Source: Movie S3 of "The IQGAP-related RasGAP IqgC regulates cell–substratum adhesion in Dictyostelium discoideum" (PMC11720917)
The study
The authors examine the IQGAP-related protein IqgC in the amoeba Dictyostelium discoideum, asking whether and how it takes part in attachment of cells to the surface beneath them and in migration.

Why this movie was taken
It compares IqgC with a marker of cortical F-actin at the ventral (surface-facing) membrane. A wild-type (AX2) vegetative cell migrating randomly on glass expresses YFP-IqgC and mRFP-LimEΔCC, which labels F-actin. TIRF microscopy, penetration depth 100 nm, shows only the region next to the glass. The two channels are side by side: left green, presumably YFP-IqgC; right magenta, presumably mRFP-LimEΔCC (the frames carry no channel labels). One image per second; printed clock in min:s, 00:00 to 02:30. Scale bar 10 µm.

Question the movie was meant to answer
How do the distributions of IqgC and F-actin at the ventral membrane compare, in space and over time, as the cell moves?

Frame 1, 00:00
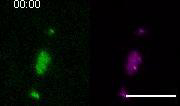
A Dictyostelium amoeba crawls by pushing out actin-driven protrusions, gripping the glass briefly, and releasing its rear. From other work, it lacks classical integrins but uses integrin-like Sib proteins with talin and paxillin, and short-lived actin foci form on its ventral cortex. IqgC is an IQGAP-related protein known to act as a RasGAP in large-scale endocytosis. Here the question is whether it also works at the adhesive surface, and whether it follows F-actin, reported by LimEΔCC, or has its own pattern and timing.

At the start, the cell appears to touch the glass at only three separate places: a central contact about 3 by 5 µm and a small one toward each end. They span roughly 13 µm, so they plausibly belong to one cell whose body arches out of TIRF range between them, though its outline is not visible. Both proteins are present at all three contacts. In the central one, IqgC is spread fairly evenly, while F-actin adds a bright punctum with no obvious IqgC counterpart. Shared broad signal may partly be cytosolic probe brought near the glass, so it shows close contact more surely than co-recruitment. One frame cannot tell which end leads.

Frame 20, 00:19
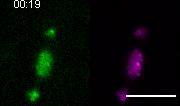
The cell stays in place for these 19 s, holding all three contacts while remodelling actin within them. In the central contact, the first F-actin punctum fades within about 6 s. Another rises nearer the upper end, peaks around 5 s and is almost gone by 10 s, and new ones appear along one side by 16–19 s. Such brevity fits the actin dots known from Dictyostelium, sites of close contact with average lifetimes of 15–20 s (PMC9197732). IqgC forms no comparable bright spots there. Its contrast at the two strongest foci rises by only about 20–25%, against about 50% for F-actin, and closer apposition at an actin dot could produce that.

Both end contacts spread in both channels. In the upper one, IqgC gathers into a bright spot by about 10 s, while F-actin stays broader. The lower one pushes out a short side lobe by 6–10 s, then rounds up. There IqgC is at least as bright as in the central contact, whereas F-actin is dimmer, hinting at relative IqgC enrichment, although the scale bar covers part of the actin signal. With both ends growing, neither is clearly the front.

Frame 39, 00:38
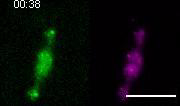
The cell lowers more of its underside onto the glass: narrow bridges join the central contact to both end contacts, becoming visible from about 28–32 s in both channels. This supports the earlier inference that one cell spans all three contacts. The ends barely move, so the cell is probably settling its arched regions closer to the glass rather than advancing.

F-actin in the central contact shifts from place to place. The side foci fade by 25 s, while a weaker focus at the upper corner, present from about 20 s, persists until about 36 s. A new one appears at the lower side by 32 s and by 35–38 s has grown into a bright patch about 1.2–1.4 µm across. IqgC barely concentrates there, again separating it from local actin assembly.

IqgC instead keeps its bright spot fixed in the upper end contact throughout, now for close to 30 s, with a fainter partner beside it and only diffuse actin around them; it also keeps a bright core in the lower contact. Already outlasting most actin foci, these could mark adhesion-related assemblies, but no adhesion marker is present to test that.

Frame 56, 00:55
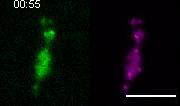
The cell now shows its polarity: it advances at the upper end and releases the lower one. A new contact forms about 2.3 µm beyond the upper one from 46–49 s and is about 3 µm wide by 55 s, probably where a protrusion touches down. Both proteins enter it together, as the same two faint puncta about 1.4 µm apart. The balance at first favours actin: the IqgC-to-actin ratio is about 40% of that under the cell body at 50 s, but climbs by 55 s. Meanwhile the lower contact narrows from about 41 s, then shrinks quickly after 49 s. Its IqgC core persists through much of the narrowing and is nearly gone by 55 s, while a small F-actin punctum remains in the retracting tail.

In the former upper contact, IqgC now forms two bright spots, the outer one being the spot there since about 10 s. Both stay nearly fixed relative to the glass as the cell extends past them. The F-actin punctum that appears there from 49 s sits beside them. Staying put and fading upon release both fit an adhesion-linked IqgC pool, though membrane lift-off alone could explain the rear loss. Centrally, the actin patch gives way to transient foci, with only weak IqgC rises at those on the neck and side margin.

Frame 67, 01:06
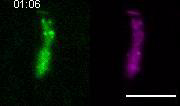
The cell advances stepwise at its upper end and completes release of its tail. F-actin appears from about 57 s in a thin strip roughly 1.6 µm ahead of the previous front contact, then strengthens into a band about 2.5 µm wide. This is probably the edge of a new protrusion touching down. IqgC arrives within the same 1–2 s but stays dim: by 01:06 its ratio to actin there is still only about 40% of that under the cell body, so this young contact is relatively actin-rich. Behind it, the membrane settles onto the glass until the separate contacts form an almost continuous strip by 01:06, while the last tail puncta fade by about 01:02–01:04.

IqgC stays in the paired spots of the older upper contact, fixed on the glass, after the neighbouring F-actin punctum disperses by about 01:00. In the contact begun at 46 s, one IqgC spot nearly doubles in contrast while the weak actin punctum that formed with it fades. There the IqgC-to-actin ratio has roughly doubled since 50 s, so IqgC gains on actin as this contact ages. Closer apposition should raise both signals and would not readily explain a change in their ratio. Centrally, small actin foci still turn over beneath nearly even IqgC.

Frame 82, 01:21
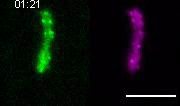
The cell consolidates its newest front contact while drawing in its rear. The actin-rich strip, touching the glass since about 57 s, hardly advances. Instead, F-actin strengthens there from 01:16, and by 01:21 the membrane behind has settled, so the strip joins the rest of the contact. IqgC rises in the same steps, about 01:08 and 01:16–01:20, and forms a distinct spot there by 01:18–01:21. It gains proportionally more than actin, lifting the IqgC-to-actin ratio from about 0.6 to 0.8, still half that under the rear body. Settling membrane could raise both signals; the shift in ratio suggests that IqgC content grows as a contact ages.

Behind the front, the IqgC pair in the contact begun at 46 s has brightened, and the older pair remains in place on the glass, its outer spot now for about 70 s. By contrast, two F-actin foci in the narrow middle region appear by 01:08, peak near 01:11 and fade by about 01:18–01:22, without distinct IqgC spots; another brightens near the rear at 01:18. The rear edge withdraws about 0.8 µm, yet IqgC stays bright in the remaining rear contact.

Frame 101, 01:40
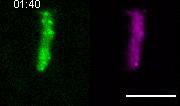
The cell pauses. Its front does not advance and its rear barely withdraws, while the narrow middle region broadens slightly, probably as more membrane settles onto the glass. Thin, faint actin-containing extensions appear at both sides of the front by about 01:27, perhaps filopodia or edges of a protrusion touching down; neither becomes a new contact.

F-actin becomes more uniform as its foci grow sparse. The two present at 01:21, in the middle and rear, are almost gone by 01:27. One peaks near 01:30, between the two IqgC pairs, and disperses by 01:37; another appears near the rear at 01:40. None has a distinct IqgC spot.

IqgC keeps the outer spot of its older pair, now for about 90 s, though this drifts roughly 0.4 µm inward, while its inner partner weakens from about 01:24. One member of the front pair weakens too, and the spot nearest the leading edge holds steady. Lifetimes of this order match ventral adhesion foci, which last about 1–2 min in other Dictyostelium work (PMC12871552), though no adhesion marker tests the identity here. As foci thin out at the rear, actin there falls while IqgC stays strong, leaving the rear richer in IqgC relative to actin than the middle.

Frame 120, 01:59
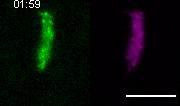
The cell stays paused, with both ends nearly holding their positions while actin turns over beneath it. The rear F-actin focus seen at 01:40 is almost gone by 01:46–01:50. By 01:46 another forms in the front half, between the two IqgC pairs, close to where one peaked near 01:30. It broadens to about 1 µm, then disperses by 01:56–01:59. IqgC rises there at the same time by roughly 15%, against some 65% for F-actin, and falls back with it. Even a strong burst of actin therefore brings little IqgC, and since actin dots are sites of close contact (PMC9197732), apposition may account for what it brings. Tiny actin puncta also come and go along the rear margin.

The older IqgC pair weakens gradually rather than vanishing: the inner spot becomes faint, while the outer one, on the glass for well over 100 s, loses contrast but is still detectable at 01:59. Diffuse IqgC beside it does not fall, so bleaching is an unlikely sole cause and the assembly probably loses IqgC without detachment. Small IqgC spots remain near the front. The rear contact narrows from about 2.7 to 2.1 µm and its IqgC dims by about 15%, perhaps early loosening, but it has not yet released.

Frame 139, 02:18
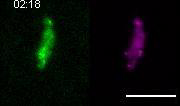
The cell begins to withdraw its former front while holding its rear, so its polarity may be weakening or reversing. The front contact narrows from about 02:05 and its tip pulls back roughly 1.3 µm by 02:18. The IqgC spots at the leading edge and one side fade by about 02:12–02:16, but one member of the front pair, on the glass since about 00:50, stays nearly in place and brightens. An F-actin focus forms beside it and partly overlaps it by 02:12–02:15. Because the IqgC spot was there first and was already brightening by 02:08, actin assembly there did not recruit it.

Farther back, an F-actin focus peaks near 02:08 and disperses by 02:15 without a distinct IqgC spot. IqgC instead gathers by about 02:12 into a brighter patch some 2–3 µm ahead of the tail tip. The tail tip itself keeps dimming, so the rear as a whole is not strengthening its hold. By 02:18 new actin foci flank this IqgC-rich patch and another sits near the tail end, perhaps starting lateral protrusions. Closer apposition could explain some of the IqgC gain.

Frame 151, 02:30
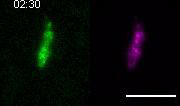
The cell keeps loosening its former front and gathers its remaining adhesion toward the rear. The front contact narrows to about 1 µm and dims in both channels, actin more than IqgC, and its actin focus disperses by about 02:24. The IqgC spot beside it outlasts that focus. As the contact shrinks, the spot slides rearward from about 02:18, by roughly 0.3 µm at 02:24 and 0.55 µm at 02:30, perhaps because its grip is slipping.

The flanking actin foci suggested earlier as starts of lateral protrusions produce none: one fades by about 02:24, the other by about 02:28, and the contact's sides draw in. The tail-end focus also fades. New foci arise along the midline from 02:24, leaving F-actin strongest in the middle and weaker at the rear, where IqgC is brightest. The rear does not extend, so reversal remains unproven.

Across the movie, IqgC and F-actin share the contact area but differ in pattern and timing: actin foci mostly turn over in about 10 s, bringing only slight IqgC rises, while at least two IqgC spots last about 100 s. This fits a role in adhesion, but without an adhesion marker does not establish it.

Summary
A Dictyostelium amoeba moves by placing actin-rich protrusions on the glass, holding contacts behind them and releasing its rear. This cell begins on three separate contacts (00:00), which join as more membrane settles by 00:38. It then polarizes: new front contacts form from about 00:46 and 00:57, carrying the front edge roughly 4 µm forward, while the old tail detaches by about 01:04. The cell pauses from about 01:21 to 01:59, then withdraws its former front until 02:30 without extending its rear, so reversal is not shown.

Throughout, F-actin foci usually form and disperse within about 10 s. IqgC is spread over the contact area but also forms small spots that stay nearly fixed on the glass as the cell advances past them; at least two last about 100 s, matching the 1–2 min reported for ventral adhesion foci (PMC12871552). Both proteins enter each new front contact within a couple of seconds of each other, but young contacts are actin-rich and the IqgC share climbs as they age. This suggests, without proving, that actin drives protrusion while IqgC accumulates in maturing adhesions.

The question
IqgC and F-actin share the ventral contact area but differ within it and over time. The actin patch at 00:38 has almost no IqgC counterpart. At 01:21 paired IqgC spots lack matching actin foci, and actin foci lack distinct IqgC spots. At 02:30 F-actin is strongest in the middle and IqgC toward the rear. The separation is not absolute. The two faint puncta that start the contact at 00:46–00:52 carry both proteins, and IqgC contrast rises slightly with nearly every actin focus, typically by about 15% against about 40% for F-actin. Actin dots are sites of close contact (PMC9197732), so apposition may explain that. In the companion movie of IqgC with paxillin B the spots overlap far more closely (local correlation about 0.74, against 0.40 here), and earlier work found paxillin B foci distinct from actin dots (PMC9197732). The authors' caption likewise says that IqgC and LimEΔCC do not colocalize. The movie therefore answers the comparison fairly clearly for this one cell; cytosolic probe adds shared signal, LimEΔCC may miss some actin, and the movie does not establish a function in adhesion.

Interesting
First, the IqgC-to-actin ratio in new contacts starts at about a third of that under the cell body and climbs: it doubles within 16 s in the contact begun at 00:46, and takes about 40 s to more than double in the one begun at 00:57. Stable recruitment may require adhesion maturation; in other work IqgC joins foci about 4 s after paxillin B and needs it (PMC12871552). Confidence is moderate, since the ratio also shifts if actin declines. Measuring IqgC against a membrane marker across many new contacts, with paxillin or talin, would test this.

Second, IqgC spots in attached membrane have separate fates. The older pair fades gradually from about 01:20 while its membrane stays on the glass and diffuse IqgC beside it does not fall, whereas one front spot brightens after 02:00. Assemblies may therefore dissolve one by one without detachment, and bleaching alone is an unlikely cause. Confidence is moderate. FRAP and simultaneous reflection interference imaging would help; the paxillin-null companion movie, where IqgC looks smooth, suggests what holds the spots.

Third, the rear becomes relatively rich in IqgC from about 01:30 as its actin declines, and the front contact does so while it withdraws after 02:20. The first tail was also IqgC-rich, but lost IqgC before its last actin punctum. IqgC may help retain ageing contacts or regulate their release. Confidence is low from one cell. Membrane-normalized ratios, plus release timing in iqgC-null and rescued cells, would test it.

